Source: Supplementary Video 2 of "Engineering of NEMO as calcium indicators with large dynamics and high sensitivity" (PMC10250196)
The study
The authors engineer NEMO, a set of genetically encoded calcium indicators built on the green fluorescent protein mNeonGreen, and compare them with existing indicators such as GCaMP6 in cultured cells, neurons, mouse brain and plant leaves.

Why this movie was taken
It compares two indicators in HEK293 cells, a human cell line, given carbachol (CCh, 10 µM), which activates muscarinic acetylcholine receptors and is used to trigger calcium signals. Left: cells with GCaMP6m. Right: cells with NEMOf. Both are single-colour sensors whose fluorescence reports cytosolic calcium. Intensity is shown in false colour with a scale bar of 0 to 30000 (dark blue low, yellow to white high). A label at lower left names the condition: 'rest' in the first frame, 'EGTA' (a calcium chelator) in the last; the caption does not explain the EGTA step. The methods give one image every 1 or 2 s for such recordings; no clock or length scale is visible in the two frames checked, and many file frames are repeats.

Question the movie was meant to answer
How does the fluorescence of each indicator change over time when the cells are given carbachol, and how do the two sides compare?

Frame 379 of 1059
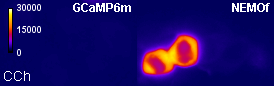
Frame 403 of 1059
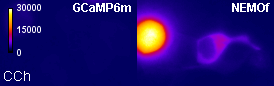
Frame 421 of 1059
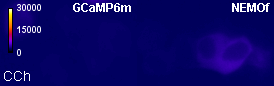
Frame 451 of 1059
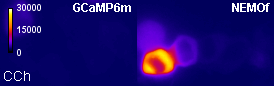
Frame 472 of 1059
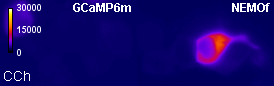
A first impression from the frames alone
The round cell that releases calcium strongly but takes little in shows no nuclear shadow, so it may be mitotic with entry shut down. Seen: in frames 363, 403, 483 and 502 this cell is a smooth disc, brightest in its centre at 403, while every clear chain cell shows a dim nuclear oval. It fires some of the tallest carbachol spikes, yet is barely visible at 721-724 when chain cells rise on added calcium, and reaches only about a quarter of the scale by 755. Its outline is then more diffuse. Known: cells round up in mitosis, losing the nuclear envelope would let sensor spread evenly, and store-operated entry is suppressed in mitosis in several cell types while IP3-driven release can persist. Inference: a single mitotic state would explain the shape, the missing nucleus and the release-entry mismatch. My earlier notes offered only fuller stores or less STIM-Orai. A loosely attached or out-of-focus cell is a strong rival, because blur can hide a nucleus.

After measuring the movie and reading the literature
Round cell fires, but responds weakly at end
One round cell without a visible nucleus (1 of 12 cells measured) fired tall calcium spikes but gave only a late, weak rise at the final calcium step; blur could hide its nucleus, and the paper's own plot shows ionomycin at that step, so the movie does not show a dividing cell with its calcium entry shut.

The proposed meaning, a mitotic cell with store-operated entry shut, lacks every test it needs: a DNA marker, a focus series, a calcium add-back without ionophore, and more than one cell. The observation itself is real, in one cell.

That round cell at the edge of the NEMOf field fires four separate spikes of about 25,000-28,000 units, equal to or taller than the touching neighbour's and somewhat shorter-lived. Its brightness falls smoothly from the centre, whereas a neighbour's nucleus is at 0.44 of its cytoplasm. It stops oscillating by about frame 600. At the step labelled 'Ca', chain cells are at 24,000-30,000 by frame 727, while the round cell, with glare fitted away, stays near zero until about 729 and peaks at about 2,900 at 759 (3,700 by a second method). That is at most about a tenth of its clipped first response. None of the other 11 cells measured looks this weak: five of five GCaMP6m cells reach 0.81 or more of their carbachol response, two NEMOf neighbours about 0.67 and 0.83, and four chain cells clip. Its resting signal is unchanged, so sensor was not lost.

Mitosis does not follow. The missing shadow is weak evidence: an ordinary nucleus fits the softly focused disc about as well as none (residual 0.0177-0.0184 against 0.0176). Against me, no nucleus is nominally best, and nucleus models need blur and shape readjusted. The step is also not a clean test of store-operated entry. Fig. 2a and Extended Data Fig. 5b mark ionomycin there, with external Ca2+ already drawn under carbachol; that the movie follows this protocol is inferred from its matching sequence. A small rise could reflect ionophore delivery, emptied stores, pumping or low entry. The outline also grew, which suits a loosely held or swelling cell but does not rule out mitosis.

Published single-cell traces do spread widely at this step, yet within this movie the cell is an outlier, and an apparently round GCaMP6m cell responded normally. No second clear case appears in two other movies.

M-phase suppression of store-operated entry is already reported in synchronised cells (PMC4768259). Only one unstaged cell is left as new. I judge a loosely attached interphase cell with a weak ionomycin response most likely (about 50%), and mitosis with suppressed entry about 12%; the cause is untested. A DNA stain, a focus series and a thapsigargin add-back without ionomycin would decide it.

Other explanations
1. Mitotic cell with store-operated entry suppressed: about 12%. For: round shape, even sensor, nominally best fit without a nucleus, release with little later rise; M-phase SOCE suppression reported in other lines (PMC4768259). Against: a nucleus is not excluded; ionomycin is plotted at the step and can carry Ca2+ itself, so channel suppression alone need not give a small rise; no furrow or division seen in the frames viewed; no DNA marker. The mitotic state itself, without the entry claim, is not excluded. The growing outline does not decide either way.
2. Genuinely low entry, fast clearance, or store/receptor run-down in a non-mitotic cell, whatever its attachment: about 30%, overlapping the main explanation. For: outlier ratio (1 of 12), narrower spikes than the touching cell, silence from about 600, quick fall of the late signal. Against: entry, clearance and drug access cannot be separated; neighbours clip.
3. Display or glare artefact creating the mismatch: under 5%. Glare explains nearly all the round-cell signal at 721-729, so removing it widens the mismatch.
4. Loss of sensor, lysis or detachment: under 3%; resting signal unchanged in EGTA.
5. Focus change at the step hiding a normal response: about 5%. The sharp template fits better, but the edge did move.

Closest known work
Nearest opened: PMC4768259 (passages). SOCE falls from S to M phase in SiHa and U2OS cells after thapsigargin and Ca re-addition; cites Smyth 2009. Same idea of weak entry in M phase; differs in synchronised, DNA-scored populations without ionomycin at that step. What is left as new: only one unstaged HEK293 cell that spikes on carbachol and responds weakly at an ionomycin/Ca step.
PMC10250196 (source, opened): same experiment; plots heterogeneous single-cell responses; does not pair shape or nucleus with response.
PMC12341962 (opened, passages): 10 uM CCh in STIM1/2-knockout HEK293 gives very varied single-cell patterns; no morphology and, in the passages read, no ionomycin step.
PMC3552519 (Smyth 2009; tried, not in the open collection): known only through its citation in PMC4768259.
PMC10165398 (abstract opening only): interphase cells round on partial adhesion loss in a way that superficially resembles mitotic rounding; no calcium comparison in what I read.

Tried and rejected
Counting the missing shadow as evidence of nuclear breakdown: rejected, because models with and without a nucleus fit about equally after refitting, although no nucleus is nominally best. Raw quarter-scale value at 755 as the cell's own response: rejected, a large part is chain glare. Sensor loss: rejected on equal resting signal. Citing the right-edge and top cells as proof of wide response spread in this field: withdrawn; their step/CCh ratios (about 0.83, 0.67) are not low. Difference images: usable only by eye, since clipped neighbours leak glare. Video 1 dome as a second example: too much glare and possible movement. Absolute timing: not measured; file frames repeat and solution changes appear spliced. First CCh peak comparison: clipped.

